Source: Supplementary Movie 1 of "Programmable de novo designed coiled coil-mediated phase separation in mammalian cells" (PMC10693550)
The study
The authors design artificial proteins made of short coiled-coil segments (peptides that pair weakly with a matching partner) joined by linkers, express them in cultured mammalian cells, and test how segment number, pairing strength, order and linker type affect how the proteins distribute and behave in the cell.

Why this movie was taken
It is part of the basic description of the first two-protein design. Living NIH-3T3 mouse fibroblasts were transfected with 100 ng of each of two plasmids and imaged by confocal microscopy, typically about 48 h later. One protein carries mCitrine and three alternating repeats of segments S1 and S3 with rigid helical linkers; the other carries TagBFP and three S2 then three S4 segments with short flexible linkers. S1 is designed to pair with S2, and S3 with S4. The single panel merges the yellow (mCitrine) and cyan (TagBFP) channels, so signal from the two proteins looks greenish. The compact bright bodies are what the authors call condensates. No drug is added. Frames are 15 s apart; the printed clock (min:s) runs from 00:00 to 20:00. Scale bar 10 µm.

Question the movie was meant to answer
How do the bright bodies behave over time in a living cell, in shape, position, number and any contacts between them?

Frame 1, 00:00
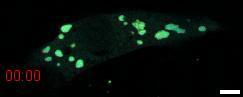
This fibroblast is making two designed proteins whose coiled-coil segments pair across chains: S1 with S2, S3 with S4. Each chain carries six segments, so one molecule can hold several partners at once. Many weak bonds can then link the chains into a network that separates from the cytosol, much as multivalent proteins build natural condensates. Weak pairing should let bonds break and re-form, so the material might flow, round up and fuse; in simulations of sticker-and-spacer chains, long-lived bonds instead arrest fusion (PMC11788481). The movie tests which behaviour appears in a living cell.

Assembly is already well advanced, as expected about two days after transfection. Seventeen bodies, from specks near 1 µm to irregular masses 7 to 10 µm long, stand out far brighter than the faint diffuse pool of mCitrine and TagBFP that fills the spindle-shaped cell. They lie on both sides of a broad body-free region where the diffuse signal is weaker, probably the nucleus, and extend into the tapering process, so they appear cytoplasmic. Small bodies are fairly round, but several large ones are elongated or lobed, and one group looks like abutting units. That suggests slow relaxation, incomplete fusion or crowding by organelles and cytoskeleton; one frame cannot decide. The mCitrine-to-TagBFP balance also seems to vary between bodies, although focus could contribute.

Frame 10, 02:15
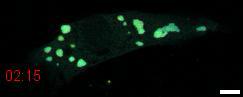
The condensates behave as a soft, slowly flowing material: they deform, join and partly relax within two minutes. In the tapering process, two large bodies close in on each other and touch by about 01:00. By 01:30 they are bridged around a small pocket of cytosol, which becomes fainter by 02:15 but does not fill completely. Chains at the two surfaces probably exchange S1–S2 and S3–S4 partners, knitting the networks together, while surface tension draws the joined material around the pocket. The partner that was long and thin has also shortened.

The merger is incomplete, since the joined body stays irregular and its halves keep different signal, so chains have mixed little across the junction so far. Its area equals the sum of the two partners, about 49 µm², so they meet side by side rather than overlapping in depth. Beside the nucleus, the abutting units have smoothed into one elongated body, and the large body at the opposite end of the cell has become rounder. Others, though, stay or become angular, suggesting viscous relaxation working against cytoskeletal or organelle forces. Most bodies barely travel, so contacts depend on close neighbours.

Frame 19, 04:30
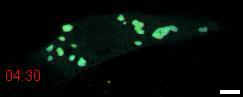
The joined condensate in the process keeps consolidating, as expected if S1–S2 and S3–S4 pairs break and re-form within it. Between 02:15 and about 03:45 its nucleus-facing part becomes broader and smoother, while the distal partner narrows to an arm. The mCitrine/TagBFP difference also softens, first beside the junction and only later toward the arm's tip, as expected if chains flow and mix across the old contact, although a shift in depth could contribute. The small dark spot within the broad part is probably the cytosol pocket enclosed during contact: it stays traceable, faint at times, and ends up inside the nucleus-facing part.

Relaxation is not one-way. The elongated body beside the nucleus, which had seemed to smooth into one, is lobed and waisted again by 04:30, so its earlier smoothing was not lasting; tugging by cytoskeleton or organelles, or rotation, could explain this. At the opposite end of the cell, condensates stretch and reorient but stay separate despite being only micrometres apart, so proximity alone does not ensure fusion. Two tiny specks fade from view, through dissolution or loss of focus.

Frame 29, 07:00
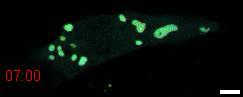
The condensates keep relaxing where they have fused, while others are pulled out of shape. In the process, the joined condensate nearly loses its waist: the distal arm thickens until, by 07:00, the whole is a sausage about 13 µm long with only a shallow constriction and a more even mCitrine/TagBFP balance. Surface tension is probably drawing material through the old junction as S1–S2 and S3–S4 pairs re-form. It is still far from round after more than five minutes, so the material is viscous or confined by the narrow process. The dark spot persists, so the enclosed pocket is long-lived.

Near the nucleus, a tiny speck closes on its larger neighbour and joins it from about 05:30; the neighbour lengthens toward it and gains about the speck's area, a likely small fusion.

Deformation runs the other way elsewhere. At the opposite end, one oval body develops a neck and the large angular one becomes two-lobed around 06:00–06:15, yet neither clearly splits. The condensate nearest the process tip stretches, then kinks into thin, uneven pieces. Cytoskeletal or organelle forces could do this; rotation or focus could contribute.

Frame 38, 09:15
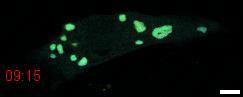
The condensates now mostly draw in toward compact shapes, as expected when surface tension works on material whose S1–S2 and S3–S4 pairs re-form. In the process, the joined condensate shortens from about 13 to 11 µm and broadens, mostly after 07:45, as its distal arm is drawn toward the nucleus-facing part and the last of the waist goes. The arm's tip, once clearly poorer in mCitrine, comes to match the rest by about 08:00, consistent with mixing that has taken some six to seven minutes. The dark spot enlarges and changes shape, so it is probably trapped cytosol or a soft inclusion that the material flows around.

At the opposite end, the necked oval appears as two bodies at 07:30–07:45, then one again by 08:30. Signal in the gap stays well above cytosol level, so a thin bridge, partly out of the focal plane, may have persisted; brief fission and re-fusion would look similar. Its two-lobed neighbour smooths, and the pieces near the process tip gather into one body. The lobed condensate beside the nucleus still fluctuates. The edges of the condensates stay equally sharp, so a general focus drift does not explain the compaction.

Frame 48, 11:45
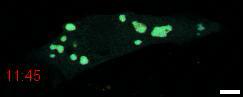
A second pair of condensates now joins, so fusion is not peculiar to the narrow process. At the opposite end of the cell, a round body and its once-necked oval neighbour sit apart until about 10:15, touch at 10:30 and share a bright bridge by 10:45. S1–S2 and S3–S4 pairs probably form across the contact, as in the first merger. The bridge, about 2 µm wide, barely thickens by 11:45 and the joined body is still waisted, while its outer end stays relatively poor in mCitrine, so coalescence and mixing lag well behind contact. The nearby angular body meanwhile becomes more compact.

The large condensate in the process stops rounding and turns ragged again. Its long-lived dark spot fills after 10:00 and is gone by 11:00. At 11:15–11:45 a dark spot appears nearer the distal end and opens as a notch at the margin. Trapped cytosol may be escaping through the edge, or the ragged surface may be folding in afresh. Either way, the spot was not a fixed solid inclusion unless it left focus. Near the process tip, the body that had gathered into one dims and breaks into small pieces, through pulling, partial dissolution or a shift in depth.

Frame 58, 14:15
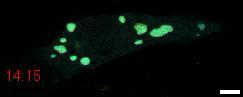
The second merger now runs nearly to completion, showing that material flows through the junction after contact. The pair at the end of the cell opposite the process stays dumbbell-shaped, with a neck about 2 µm wide, until about 13:00. The smaller lobe is then drawn in as the neck thickens, leaving one tapered oval by 14:15, nearly four minutes after first contact. Surface tension probably drives this, with the breaking and re-forming of S1–S2 and S3–S4 pairs setting the pace. The largest condensate near this pair also becomes rounder, and so does the lobed one beside the nucleus, whose projecting lobe is taken in around 12:00–12:45, leaving a dimmer shoulder.

The condensate in the process closes its notch and smooths its ragged edge by 12:15, yet lengthens along the process from about 10 to 12 µm by 14:15, so stretching or confinement probably still opposes rounding there. Near the tip, the dim, mCitrine-poor pieces mostly regather into one body, which argues against steady dissolution.

A faint speck beside the nucleus fades after 13:00, by dissolving or leaving focus. Small bodies change mCitrine/TagBFP balance and back within a minute, so earlier inferences about mixing from such differences deserve caution.

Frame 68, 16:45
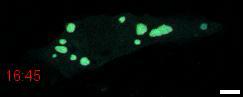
The condensates make no new contacts, and their shapes now change modestly and in both directions. Beside the nucleus, the once-lobed body finishes rounding into a compact, more even mass about 6 µm across, and the small oval near it is nearly round by 16:45, as expected when surface tension acts on material whose pairs can re-form. In the process, the large condensate loses its waist but stays about 12 µm long, which still suggests confinement or pulling.

The recently merged body at the opposite end does not go on to become a sphere. It plumps by 15:00, is drawn to a point toward the cell edge by 16:00, and ends as a smooth, narrow ellipse, probably stretched by the cytoskeleton or organelles. Its small neighbours stay separate, one to two micrometres away.

Near the tip, the dim body shifts between ring-like, ragged and round shapes, perhaps around trapped cytosol, and its tiny companion fades. The faint speck beside the nucleus also disappears. The large condensates keep sharp edges, so there is no sign of a general focus drift; the specks may have dissolved or moved out of the plane individually.

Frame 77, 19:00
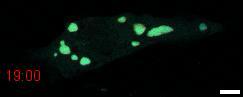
A third pair of condensates fuses at the end of the cell opposite the process. A neck forms about as quickly as in the previous merger there, but the small partner is drawn in at once instead of holding as a dumbbell for minutes. The narrow ellipse first plumps between 16:45 and 18:15, so its stretching was temporary, and a thin gap still separates it from the small oval next to it. They touch by about 18:30, and by 19:00 a continuous neck joins them while the small body has shrunk to a knob. S1–S2 and S3–S4 pairs probably bridge the contact. The higher surface-tension pressure of a small, sharply curved body would then drive its material into the larger one. The pair's total area, about 26 µm², stays constant, which favours transfer between the two over loss of the small one from focus.

Other close neighbours remain separate. The large condensate in the process becomes smoother but longer, from about 12 to 13 µm, and tapered, so rounding is still opposed there. The tiny outlying body shrinks, through slow loss of chains or defocus.

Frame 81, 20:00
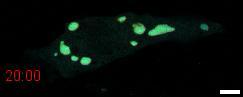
The third merger moves quickly from a neck to a single body but does not finish rounding. The neck fills by 19:15 and the waist is gone by 19:30, leaving a teardrop, as expected if S1–S2 and S3–S4 pairs re-form while surface tension draws material in. The tip then thins to a stub by 20:00 without retracting, so it may be held or pulled by cytoskeleton or an organelle.

The dim shoulder on the large condensate beside the nucleus, present on and off since about 12:45, spreads and becomes relatively mCitrine-rich with an uneven edge; uneven composition, or a lobe leaving focus, could explain it. The process condensate stays long and tapered, and two close neighbours at the opposite end remain separate, one to two micrometres apart.

Over twenty minutes, seventeen bodies have become ten, through three clear fusions, a likely fourth with a small speck, and specks that faded or left focus. Their combined area falls by only about a tenth, so most material is merged rather than dissolved. The condensates therefore behave largely as viscous liquids that coalesce slowly on contact, with the cell's interior probably limiting both encounters and rounding.

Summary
The two designed proteins build a network in this fibroblast: S1 pairs with S2 and S3 with S4, and six segments per chain let each molecule hold several partners. The network gathers into dense cytoplasmic condensates beside a faint diffuse pool. Because each bond is weak, chains can probably swap partners, so the material flows under surface tension.

Condensates are already formed at 00:00, seventeen in number. Two large ones in the process touch by about 01:00 and fuse, enclosing a pocket of cytosol; their different mCitrine/TagBFP balance evens out and the waist goes only after six to eight minutes. At the opposite end, a second pair touches at 10:30, stays a dumbbell until about 13:00 and becomes one oval by 14:15. That body then fuses with a small neighbour from about 18:30, giving a teardrop by 19:30. Between contacts, some condensates round up, but others stretch, kink or fluctuate, probably through cytoskeletal or organelle forces. Most stay near their starting places, and ten remain at 20:00.

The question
The condensates behave largely like viscous liquids: they fuse on contact, merge over minutes and tend to round. Their number falls from seventeen to ten while their combined area drops by only about a tenth, so fusion conserves the material. Positions change little, so contacts involve close neighbours. Fusion shows best at 00:00–04:30 in the process, 10:15–14:15 at the opposite end, and 18:15–19:30 there again. Rounding shows in the condensate beside the nucleus, mostly 11:45–16:45.

The movie answers the question partly. Contact, fusion and shape change are clear, and merged areas equal the sum of the partners. Loss of specks could be defocus, and apparent splitting could be a bridge leaving the plane. Partner exchange is inferred, and slow relaxation and persistent elongated shapes leave a partly elastic material possible.

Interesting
First, the condensate near the process tip dims and, after about 12:00, becomes clearly poorer in mCitrine relative to TagBFP than the large ones; before that the difference is small and varies (00:00, 06:00, 12:00, 20:00). Dimness alone does not explain it, since a faint speck beside the nucleus was relatively rich in mCitrine. Local protein supply or slow exchange with the cytosol could set its composition. Confidence is low to moderate, because depth and channel alignment matter. Calibrated two-colour stacks, and bleaching whole condensates to measure exchange, would test it.

Second, two neighbours at the end opposite the process lie 1–2 µm apart, edge to edge, for twenty minutes without touching. Cytoskeleton or membranes may cage them. In other synthetic condensates, crowding frustrates coalescence whereas actomyosin activity promotes it by reducing confinement (PMC10541124), so filaments could act either way. The separation is clear; the cause is a guess. Labelling actin, microtubules and ER, then separately depolymerising filaments and blocking myosin, would test it.

Third, the fused condensate in the process shortens from about 14 to 10 µm by 11:00, then lengthens again to about 13 µm by 20:00. External stress may oppose surface tension, or the network may stiffen; in simulations long-lived bonds arrest fusion (PMC11788481). In the authors' companion movie of a related design in HEK293T cells, a pair of similar size loses its waist within about a minute of contact and is nearly round in under three, so design or cell environment probably matters. Confidence in the lengthening is good, in its cause low. Volumetric imaging, and bleaching a spot inside it over time with and without cytoskeletal drugs, would separate these.

